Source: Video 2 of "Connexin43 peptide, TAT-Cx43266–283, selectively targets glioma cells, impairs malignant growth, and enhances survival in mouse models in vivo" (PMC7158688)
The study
The authors test a peptide made of the c-Src-inhibiting region of connexin43 (amino acids 266–283) fused to the TAT cell-penetrating sequence. They examine it in glioma cells, in cultured neurons and astrocytes, and in mouse glioma models.

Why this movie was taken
It is the untreated control of a set of three time-lapse movies of neurons; the other two films show cultures with 50 µM TAT alone or 50 µM TAT-Cx43(266–283). Here, primary rat neurons (the paper's rats are albino Wistar) were plated at 100,000 cells/cm2 and cultured with no peptide. Single panel, phase contrast, no fluorescent marker; grey levels are optical contrast only. Filming lasted 48 h. The file has 571 frames, so roughly 10 min per distinct frame if they are evenly spaced (our estimate; the interval is not given). No clock or scale bar is visible in the first and last frames, and the black side bands are not part of the image.

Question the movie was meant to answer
How do the shape and position of untreated neurons in culture behave over 48 h, as a baseline for the peptide-treated cultures?

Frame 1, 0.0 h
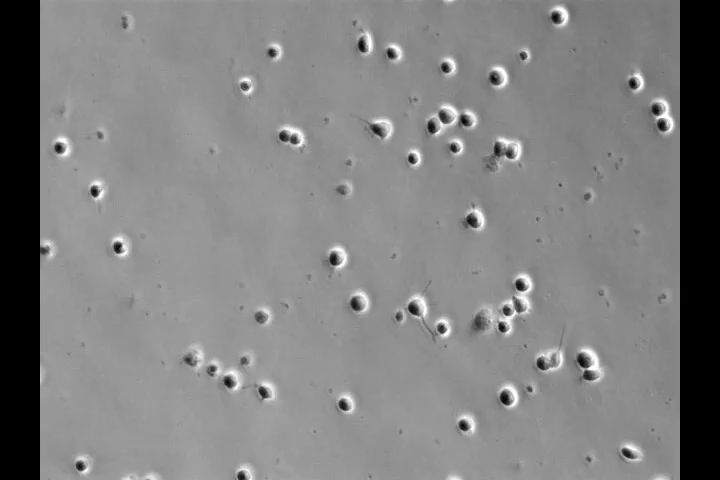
These are freshly dissociated rat neurons rebuilding their shape on a culture surface. Dissociation shears off axons and dendrites, leaving round cell bodies that must adhere and then push out new neurites. Actin-rich growth cones explore the surface while microtubules extend behind them; in other cultures, such as hippocampal neurons, several short processes appear first and one later outgrows the rest as the axon. Adhesion and growth-cone steering draw partly on Src-family kinases. The peptide under study carries the c-Src-inhibiting stretch of connexin43, so harm to normal neurons is a fair concern. This peptide-free culture shows how far neurons extend, move and survive unaided.

At this point most cells are still at the earliest stage: isolated or in twos and threes, nearly spherical, with the strong phase halo of thick, barely spread bodies. A few have begun to polarise. One tapers into a fine process, another sends thin neurites from opposite sides, and several carry only stubs. That suggests hours rather than days since plating, though the time is not given. A few grainy, low-contrast bodies without a crisp halo are probably dying cells or remnants from dissociation. No network connects the neurons yet, and one still frame cannot show which cells are viable or motile.

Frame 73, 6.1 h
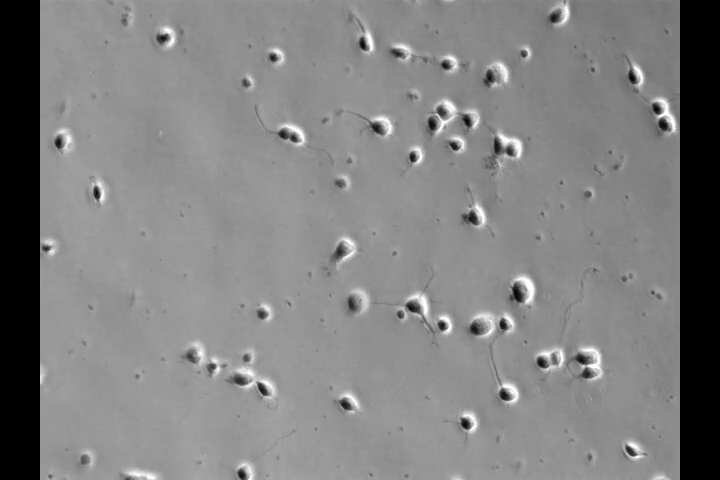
The neurons are breaking symmetry and growing neurites, while most cell bodies stay anchored near where they started. Growth is staggered and comes in bursts. One round neuron tapers by 3 h and by 4.4 h its process, about three cell bodies long, reaches a neighbour, whereas a thin fibre from another pair lengthens mainly after 4 h. A multipolar neuron keeps two older neurites and adds a third that reaches an adjacent cell by 6 h. Such unequal growth fits local actin-driven advance followed by microtubule extension; no process can yet be called an axon, nor any contact a synapse.

Adhesion is still uneven. One round cell leaves within the first hour and another appears by 2 h, probably detaching and settling, while three clustered cells compact into one mass. One large round upper cell becomes two unequal bodies within about 10 min at 3.7 h, and they stay pressed together. That speed suits division of a progenitor or glial cell, though two overlapping cells could also separate. A few bodies shrink or lose their halo, possibly dying. One grainy body I called probably dying now has a firm outline, so that label was unsafe.

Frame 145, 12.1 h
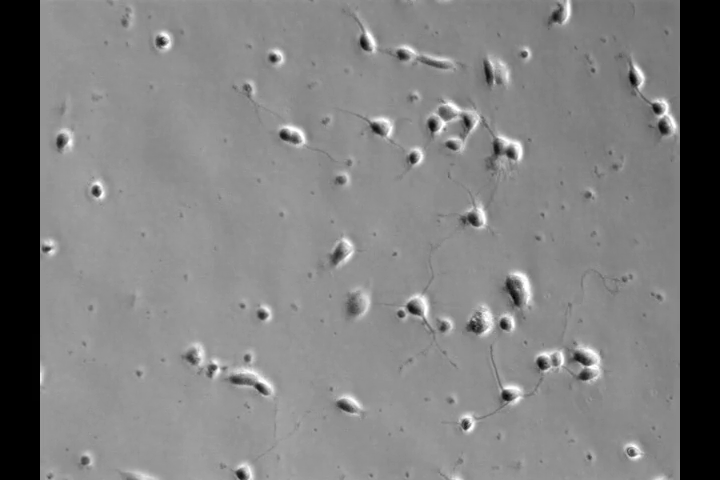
The neurons are now linking up, because outgrowth is directed into the gaps between cells while most somata stay put. The multipolar neuron's distal neurite forks and both branches lengthen, and its opposite neurite elongates late, after 11 h, its faint tip meeting the neuron above by about 12 h. Elsewhere, a process from a paired cell reaches the tapered neuron by about 8 h, and by 10 h that neuron is also linked to a third cell. Growth-cone splitting and microtubule entry into each branch could explain the fork; touching neurites are still not proven synapses. The tapered neuron's own long process thins at its tip, and after 9 h it bridges the gap to its first neighbour only intermittently.

Survival and shape diverge too. One large cell fills with bright granules from 9 to 10 h but keeps stretching and respreading, so it is active, perhaps a phagocyte, though early degeneration is not excluded. Two tapered cells round up, losing their processes. The two upper bodies that were pressed together flatten and lie side by side as elongated halves. Two other cells stretch into rods, one along an existing neurite, suggesting crawling or spreading.

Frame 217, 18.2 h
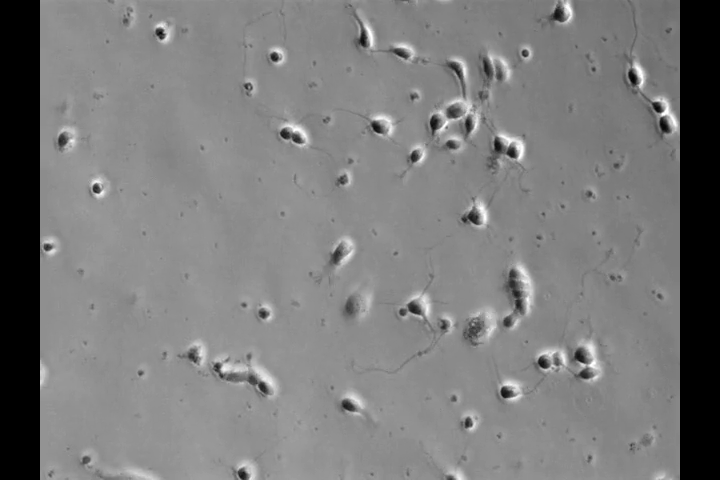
The neurons are now pruning as well as growing: some neurites win, others are withdrawn. On the multipolar neuron's fork, one branch shrinks to a stub by about 13.5 h and is gone by about 16 h, while its sister lengthens quickly until about 14 h, then stalls and curls back at its tip. Its opposite neurite pulls back from the neuron above, then sends out a faint new extension. Competition for microtubules and membrane could favour one branch, but no axon is identified. Elsewhere, the neurite beyond the paired cells keeps advancing and turns, and another near the right-hand cluster continues past its old loop.

Contacts remain reversible. The third cell's link to the tapered neuron thins from 13 h and is lost by about 15 h, leaving that cell small with only stubs, possibly failing. The tapered neuron stays linked to the pair, but its long upward process fades by 18 h. The compacted column of cells resolves into about four stacked bodies by 17 h. The rod-shaped cell, whose process reached the cluster by 14.5 h, bends toward it by 18 h, suggesting neuronal or progenitor migration. One round cell becomes grainy after 15 h, consistent with death in untreated culture. The granule-filled cell stretches, rounds and spreads repeatedly, which strengthens the phagocyte reading.

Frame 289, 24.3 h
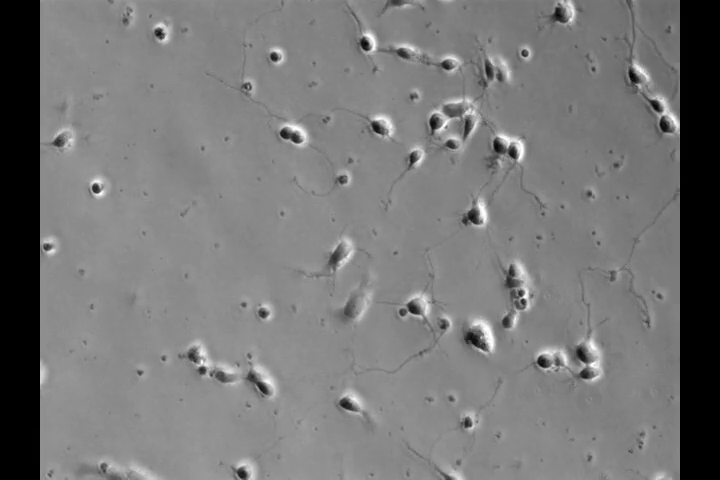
The culture is clearing cells while the survivors lengthen their wiring. The tapered neuron below the granule-filled cell flattens around a shrunken core by 21.7 h and condenses into rounded bodies by 22.5 h. The granule-filled cell then crosses to it, touches it at about 22.8 h, spreads over it near 23 h and contracts into a sphere with a rounded body inside its outline by 23.4 h. By 24 h it is back near its old position and the neuron is gone, leaving only broken neurite ends. Engulfment of a neuron that was already failing is now the best reading, and the phagocyte is probably microglial; in other brain co-cultures microglia are granular and often vacuolated (PMC4768090). In the clustered column nearby, rounded bodies with sharp rims appear from 21 h, perhaps dying cells or vacuoles.

Elsewhere, the upper neuron of the right-hand pair shortens its neurite by about 20 h, then drives out a thicker one that turns and meets a fibre by 23 h. Other neurons extend processes steadily, and the multipolar neuron's upper neurite again approaches its neighbour. The bent rod-shaped cell draws back into its chain by 19 h, so the bend was not sustained migration into the cluster.

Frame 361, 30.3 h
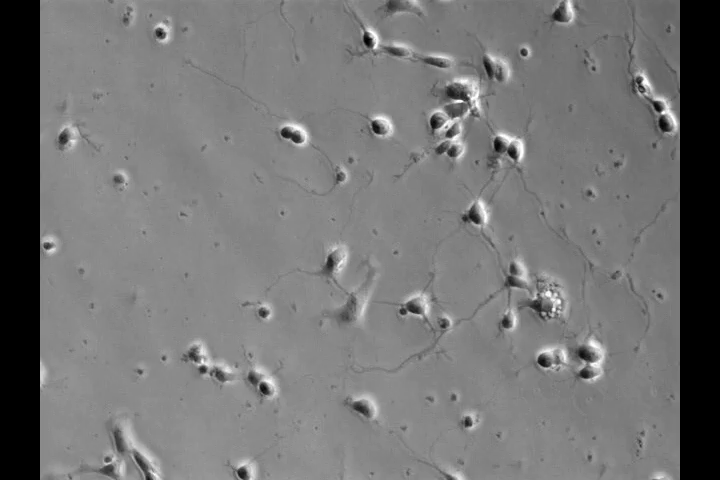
Phagocytosis now explains much of the cell loss, while neurons beside it keep wiring. Sharp rims in the clustered column mark discrete bodies, weakening my vacuole alternative: one is gone at 27 h, when the granule-filled cell is touching the column, and the other by 29 h. Between visits this cell roams, packed with bright vacuoles that are probably phagosomes. A second vacuolated cell appears at 27 h and, by 28 h, has covered a small body on a fibre and a nearby round cell, both then missing. It passes a process-bearing neuron, which remains, and reaches the upper cluster. That suggests selection, perhaps through "eat-me" signals such as phosphatidylserine, but the round cell still had a crisp halo, and activated microglia can also take viable neurons (PMC3481398). An isolated round cell at the left shifts after 28 h and flattens into grains by 30 h with no phagocyte near, so some death is independent.

The flat cell beside the multipolar neuron rounds up and splits into two rounded daughters at 27.4 h, which respread within an hour: a dividing glial cell or progenitor. The right-of-centre pair's descending neurite creeps until 29 h, then surges to a distant fibre junction. The column cell links to the multipolar neuron's fibre by about 28 h, whereas the right-hand pair's thick neurite thins and loses its turned end. Near the upper cluster, a neuron's soma shifts inward after 29 h, leaving a beaded process. Flat, probably glial cells spread in at the lower-left edge.

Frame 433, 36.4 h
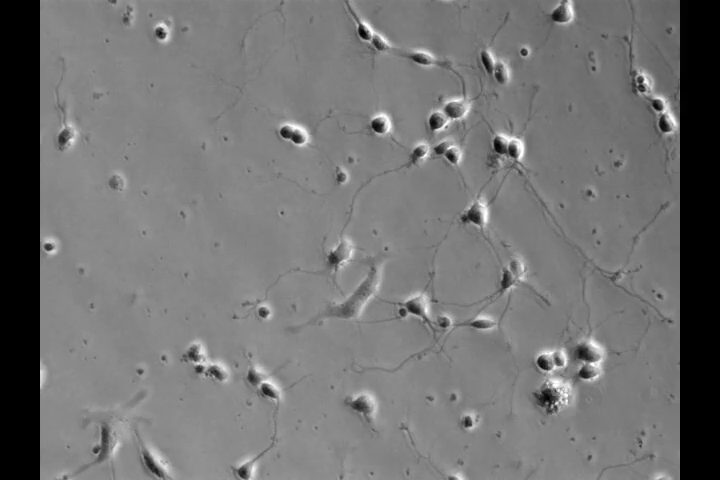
The neurons are now moving their cell bodies along the wiring they built. The small neuron below the column sends a leading process along a fibre toward the multipolar neuron by 31 h, becomes a spindle at about 32 h and slides that way, slowly, through 36 h. In the upper cluster, one soma moves out in the last hour along the process facing the lower-left neuron. That neuron's rising fibre seemed to meet this process by 34 h, was interrupted at 35 h and is continuous again at 36 h. Probably microtubule motors and actomyosin pull the nucleus along, as in neuronal migration. This also makes the soma's inward shift at 29 h look like reversible shuttling.

Outgrowth stays selective. The right-of-centre pair's fibre extends past its distant junction, with a second strand alongside, and the lower-left pair links to the bottom neuron by 35 h, while the isolated pair's long neurite thins to a beaded trace by about 34 h.

Both vacuolated cells touch neurons repeatedly, and one leaves view by 35 h, yet I see no clear neuronal loss, supporting selective clearance. The flat cells spread and elongate.

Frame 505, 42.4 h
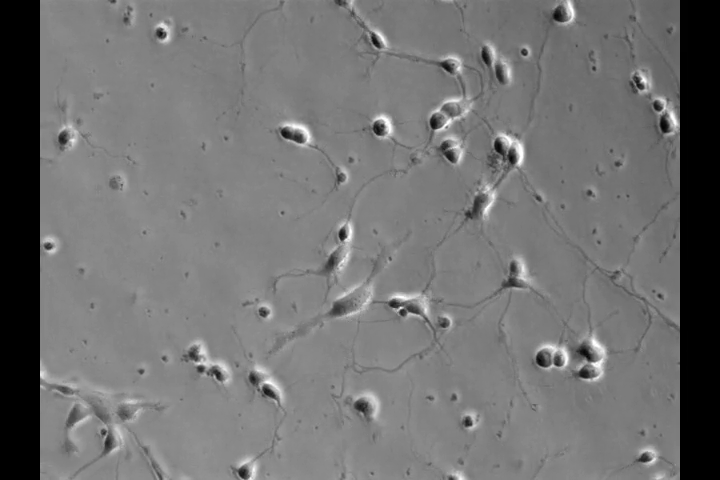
The neurons are now relocating, with small somata travelling along the neurites that link larger cells. The soma that left the upper cluster slides down the fibre from 37 h and touches the lower-left neuron by about 41.5 h, some six soma lengths away, while the fibre behind it persists. This sustained transit corrects my reversible-shuttling reading, at least for its later movement. The spindle-shaped neuron does shuttle: it reaches the multipolar neuron, overlaps it at 39.4 h, backs out, then crosses it several times between 40.6 and 42.4 h, each crossing taking only some 10 to 20 min, and ends on the far side. Contact with a larger neuron thus neither stops migration nor fixes its direction. Motor-driven nuclear pulling remains a likely mechanism, but is unseen here.

Growth still reallocates: the column pair's thick process reaches the right-hand cluster by about 40 h and then thins, and its descending neurite slows after about 39 h. The isolated far-left neuron extends a new neurite.

The vacuolated cell leaves view by 39 h, sparing the adjacent cells, again consistent with selective clearance. Among the flat cells at lower left, one spindle rounds up and splits into two at 40.4 h, and the daughters respread within about 20 min, so dividing glia or progenitors share this culture with the neurons.

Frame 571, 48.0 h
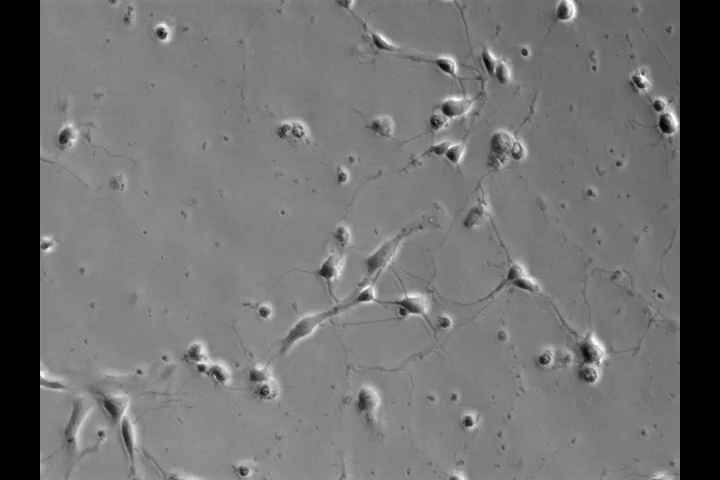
Neuronal death now outpaces wiring, although surviving neurons still adjust their connections. In the isolated lower-right pair, one cell collapses by 43.5 h and the other shrinks by 45 h. The bottom neuron's neurite breaks into beads at 44.8 h, before its soma collapses at 45.5 h; the upper-left pair becomes granular, and the lone round neuron flattens by 46 h. The neuron below the right-of-centre pair first stretches toward that pair, then rounds at 46 h and collapses by 46.5 h, while the pair itself swells and one of its cells has shrunk by 48 h. The soma that had reached the lower-left neuron also turns grainy. Neurites fail too: the column's long fibre and the right-of-centre pair's descending neurite fade into beaded traces, consistent with cytoskeletal breakdown. With no vacuolated phagocyte in view, corpses linger, so phagocytosis cannot explain this loss. Weak trophic support or imaging stress is possible.

The column pair nevertheless keeps a thick link to the right-hand cluster. The large flat cell beside the multipolar neuron rounds up at 44.7 h, is cleft in two at 44.8 h, and its daughters stretch apart by 45.3 h: a division, so glia or progenitors proliferate while neurons die. A small soma, probably the spindle-shaped neuron, shuttles along the daughters. Untreated neurons therefore show substantial spontaneous death, an essential baseline for judging peptide toxicity.

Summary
Dissociated neurons rebuild their shape by adhering, extending neurites and keeping only some of them, probably through growth-cone actin dynamics and microtubule support, which this movie cannot show. At 0 h most cells were round. Some grew processes within 3–6 h, and by 12 h branched neurites were reaching neighbours. From 12 to 24 h growth became selective, with some branches lengthening while others withdrew. Two vacuolated cells, probably microglia, took up or removed several cells between about 23 and 29 h; one failing neuron was visibly covered and enclosed. They later touched neurons without visible loss. By 36 h thin fibres linked many somata, though synapses are unproven, and some small somata travelled along these fibres to the end. Flat, probably glial cells spread and divided at 27.4, 40.4 and 44.8 h. From about 43.5 h many neurons became grainy or collapsed, and some long neurites faded into beaded traces. At 48 h a partial network survived beside uncleared remnants.

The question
Untreated neurons change from round to process-bearing and extend long, branching, reversible neurites (0, 12.1, 24.3 and 36.4 h). Most larger somata stay near where they settled, whereas a few small somata and non-neuronal cells move substantially (36–48 h). Some cells never develop visible processes, and many deteriorate late, so the baseline is neither static nor free of death (48.0 h). The movie answers clearly for this field but only partly as a general baseline: it is one field, without viability or cell-type markers, and timing assumes even frame spacing. It cannot show whether the peptide spares neurons; that needs the companion movies and replicate counts.

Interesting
Selective clearance: vacuolated cells covered small or failing cells, which then vanished, yet left other neurons in place. This could be microglial recognition of "eat-me" signals. I am confident of phagocytosis, less of selectivity, since one round cell taken still had a crisp halo and activated microglia can also take viable neurons (PMC3481398). Test with Iba1 labelling, annexin V, a pH-sensitive uptake dye and microglial depletion.

Somata moving along neurites: a spindle-shaped cell crossed the multipolar neuron back and forth, and a soma from the upper cluster travelled to the lower-left neuron. These may be immature neurons using neurites as tracks. Movement is clear, identity and mechanism uncertain. Test with doublecortin labelling, nuclear and centrosome reporters, and dynein or myosin II inhibition.

Divisions among the neurons: the flat cell beside the multipolar neuron rounded up, split and respread at 27.4 h, a cell at its position did so again at 44.8 h, and a lower-left flat cell did so at 40.4 h. Progenitors or glia thus proliferate here, and I am confident of these three. A fourth split, of a large round upper cell at 3.7 h, is less certain, as overlapping cells could separate. Test with a histone reporter, EdU, and GFAP or Sox2 staining.

